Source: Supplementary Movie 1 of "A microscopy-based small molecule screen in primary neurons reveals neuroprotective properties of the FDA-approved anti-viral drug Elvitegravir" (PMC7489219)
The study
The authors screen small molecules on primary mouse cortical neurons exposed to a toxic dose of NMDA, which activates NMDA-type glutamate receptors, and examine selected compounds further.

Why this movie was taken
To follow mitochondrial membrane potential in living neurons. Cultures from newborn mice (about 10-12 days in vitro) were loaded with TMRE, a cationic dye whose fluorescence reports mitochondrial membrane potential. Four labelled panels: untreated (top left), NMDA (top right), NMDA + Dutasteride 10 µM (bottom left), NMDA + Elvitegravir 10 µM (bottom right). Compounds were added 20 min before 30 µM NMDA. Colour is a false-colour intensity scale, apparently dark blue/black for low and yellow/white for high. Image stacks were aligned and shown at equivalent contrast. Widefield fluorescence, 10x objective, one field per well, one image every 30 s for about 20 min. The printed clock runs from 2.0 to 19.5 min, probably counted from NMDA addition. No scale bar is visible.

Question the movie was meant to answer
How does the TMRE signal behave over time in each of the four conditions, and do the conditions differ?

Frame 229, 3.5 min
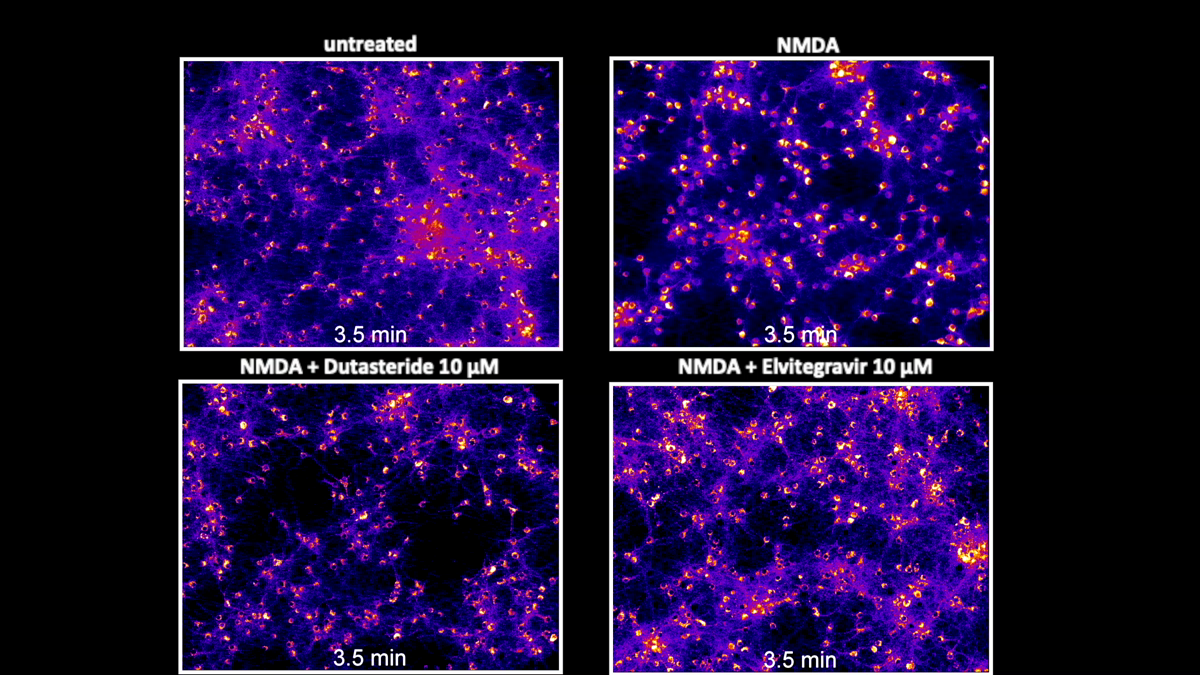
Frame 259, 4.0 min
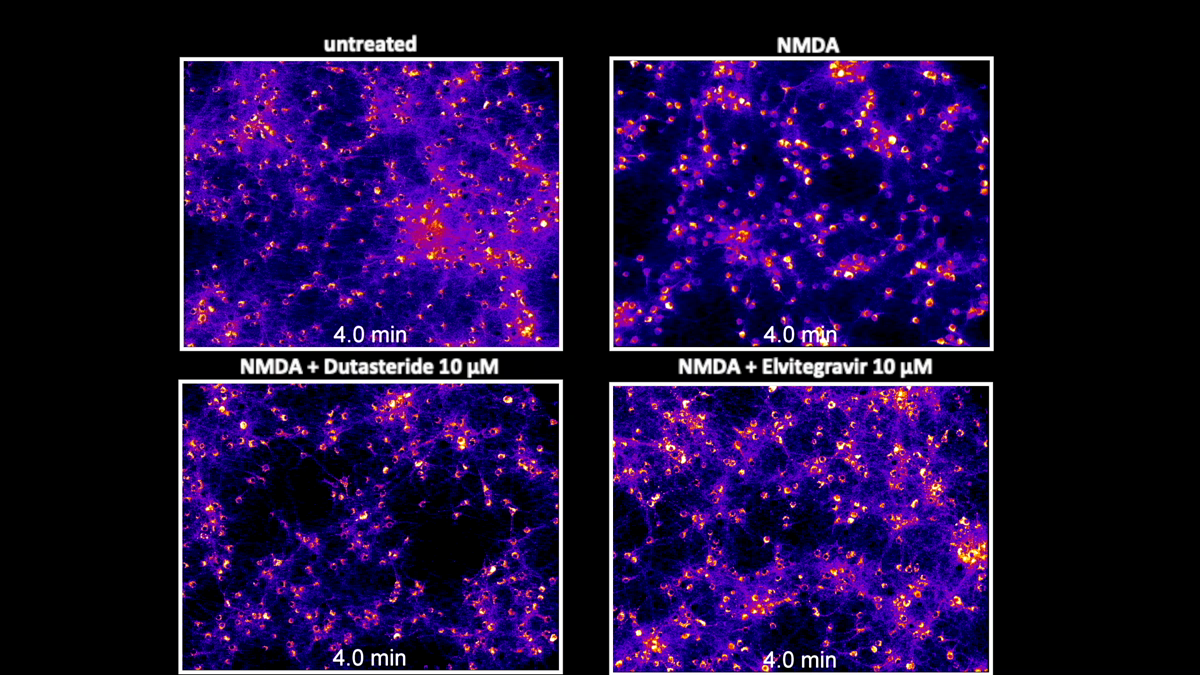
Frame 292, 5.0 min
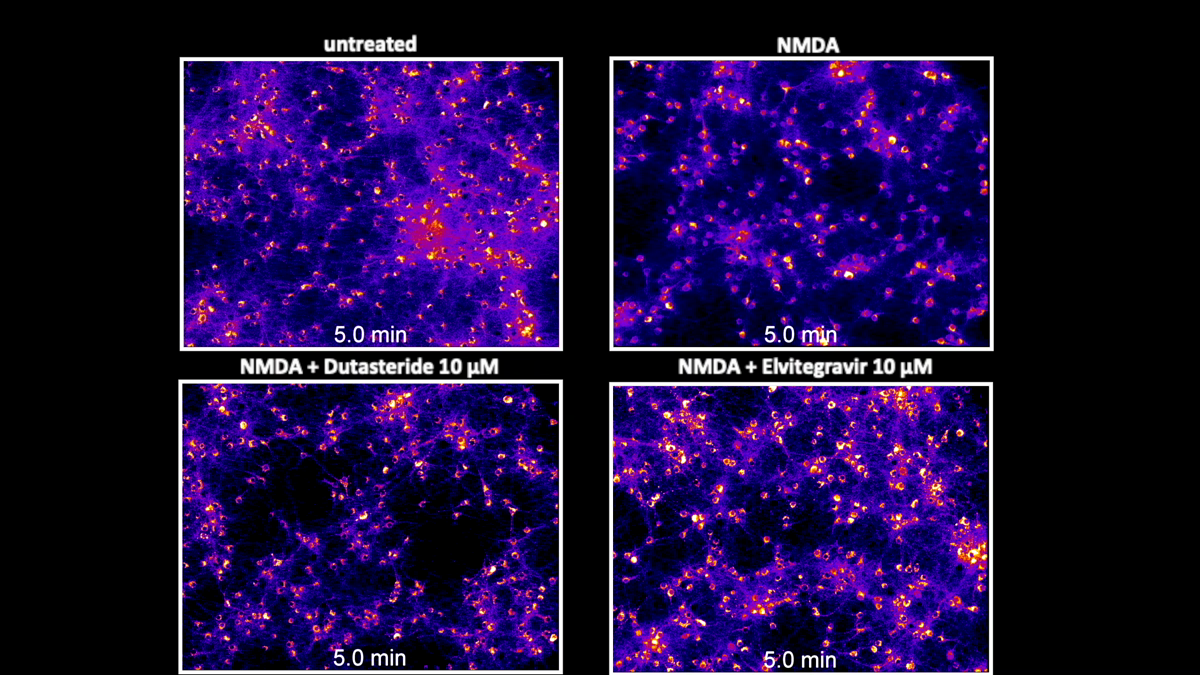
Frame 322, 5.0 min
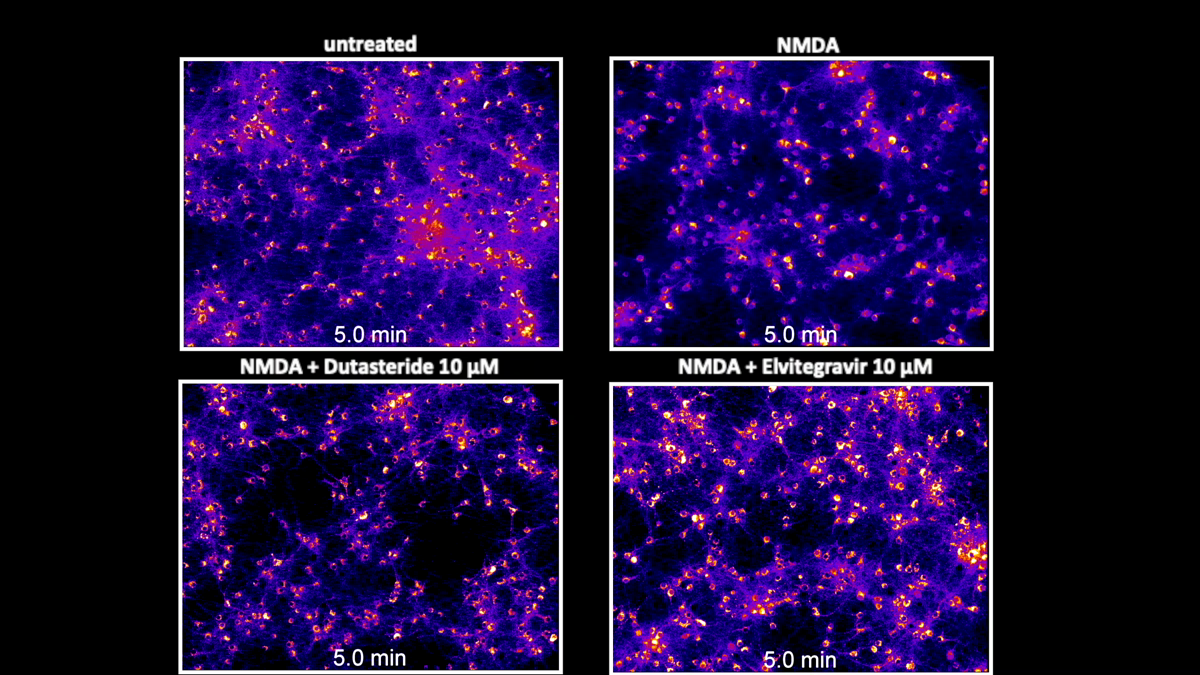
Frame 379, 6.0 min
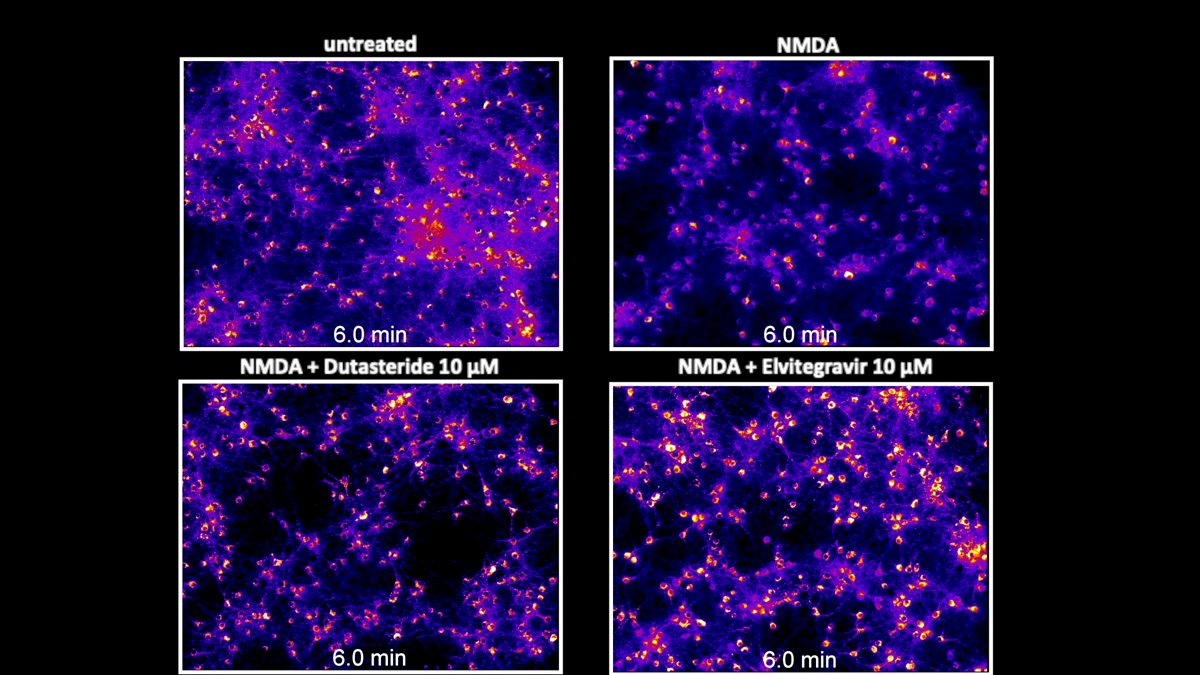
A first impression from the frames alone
Somata brighten and their nuclei fill with TMRE before the signal is lost, so a rise marks the start of failure. Seen: with elvitegravir, somata brighten in small steps from about 3-4 min. The neurite mesh thins meanwhile, nuclei gain signal, and the same cells then fade. Dutasteride-treated somata show a weaker version a few minutes later. Established: TMRE held at quenching concentration brightens when mitochondria release it. Inference: the rise is dequenching and spread of released dye. A well average or single time point near 6-8 min could therefore score failing cells as protected or hyperpolarised. Hyperpolarisation explains brighter rings, but not brighter nuclei with fading neurites. Somatic rounding could contribute.

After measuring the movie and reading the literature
Neurons brighten briefly, then lose mitochondrial dye
In neurons given a toxic NMDA dose plus a protective drug, just under half of the elvitegravir-treated and about a quarter of the dutasteride-treated cell bodies briefly brighten as dye fills the nucleus, and most then lose the signal within minutes; this pattern is already described for a similar dye.

Not tested, and needed for the proposed cause: FCCP at the end, a non-quenching TMRE dose, a plasma-membrane dye and confocal sections. The movie contains none of these.

TMRE collects in energised mitochondria, so a healthy soma is a bright ring around a dark nucleus. In the elvitegravir panel single cells turn from rings into evenly bright discs at different times, then dim. Dutasteride cells do so later and less often. A transient nuclear pulse occurs in 79/180 elvitegravir, 38/136 dutasteride and 0/78 untreated cells. NMDA alone is largely past it at 2 min (15/226). The neurite mesh fades as elvitegravir somata brighten. The observation stands, for one field per condition.

Does the rise announce failure? A fast nuclear rise does: the ring dropped below 70% within 4 min in 77/94 elvitegravir and 27/49 dutasteride cells, against 0/21 untreated. Cell-times without a rise dropped less often (993/1935 and 455/2738). But a rise of any speed does not separate lost from kept elvitegravir cells (76/161 and 10/19), 85/161 lost cells show no pulse, and brightness at 6-8 min predicts nothing. Nuclear filling does not lead the somatic peak either; it came first in 3%. The pulse is thus common but not universal, and only the fast rise is informative.

Why do somata brighten? Dye release fits nuclear filling followed by loss. Dequenching is inferred. Pulsing elvitegravir somata reach 1.78x, but with their surround only 1.09x, above 1.1 in 38/79 cells, and the whole field does not rise. Some gain may be dye moved from neurites or spread from clipped pixels. Non-pulsing elvitegravir cells gain too (1.44x). I give release 80% and dequenching as source of the brightening 60%. Hyperpolarisation does not predict nuclear filling and the fall.

The warning about well averages is weak. With a fixed region elvitegravir shows 1.04 against 1.03 untreated; only a per-frame threshold gives 1.19 against 0.99. The paper's Fig. 4b elvitegravir mean shows a shoulder, not a bump.

The paper reports delayed loss; Fig. 4a shows filled somata at 469 s without comment. PMC9313431 already describes the spike before sustained loss in cortical neurons and explains it by dequenching; PMC3709514 uses the principle with rhodamine-123. Only the dye dose and the two compounds are left. The finding is real but ordinary.

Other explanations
1. Redistribution without dequenching (dye leaving neurites or bright, partly clipped mitochondria for cytosol and nucleus): about 25%. For: neuropil fades first, field total does not rise, 14/79 cells lose local total. Against: soma plus surround still rises in 38/79, and unsaturated somata gain 1.95x (n=6). Compatible with dye release, so it rivals the quenching part only.
2. True mitochondrial hyperpolarisation as main cause: about 5%. For: rings rise slightly before or with the nucleus. Against: nucleus reaches ring level and the fall follows. It may add to the earliest rise.
3. Rounding, swelling or focus in 10x widefield: about 8%. For: mitochondria lie above and below nuclei; 25/78 untreated nuclei rise slowly. Against: the fast rise followed by loss is 0/21 in untreated. No confocal test possible.
4. Clipping or colour-map inversion: about 2%. Filling is visible in the raw frames, but most pulsing cells start clipped (59/79 elvitegravir reach index 240 or more), so gain sizes are approximate.
5. Plasma-membrane potential: not measured; PMC9313431 attributes a small early rise to it.
Entries overlap, so the figures do not sum to one.

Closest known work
PMC9313431 (opened) is nearest: rat cortical neurons, 100 µM glutamate, 100 nM TMRM for 2 h. Same: small early somatic rise, then a large spike at variable times and a sustained drop below baseline in single somata, explained as efflux and dequenching. Differs: glutamate, TMRM, confocal, 4-min interval, calcium measured together, no elvitegravir or dutasteride. Left as new: only that the pulse is visible at 50 nM TMRE with NMDA plus these two compounds, and its share of cells (79/180, 38/136).
PMC3709514 (opened): NMDA with rhodamine-123 at 26 µM, where depolarisation is read as a fluorescence increase and calibrated with FCCP. Same principle, different dye and dose.
PMC3587568 (not opened, seen): micromolar TMRM in hippocampal neurons, fluctuations and waves.
Two searches for a screen misled by such a rise found nothing on point; that is a limited search.

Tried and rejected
Discarded: a check intensities (wrong crop).
Came out against the first reader: nuclear filling leading the ring peak (3%); ring +10% at 6-8 min predicting loss (elvitegravir 91% against 89%, dutasteride 39% against 41%); nuclear gain at 6-8 min against ring left at the end (Spearman -0.11 in both, p=0.14 and 0.19); rise-only against end state in elvitegravir (p=0.81); a field-level rise; a fixed-region bump.
Correction to my first version: it leaned on pulse against loss (dutasteride 29 lost/9 kept with pulse, 26/72 without). That is partly circular, because the pulse definition includes the nuclear fall. The forward test in a check replaces it.
Not testable: dequenching; NMDA alone from its start, because the first image is at 2 min with bright, partly filled somata.

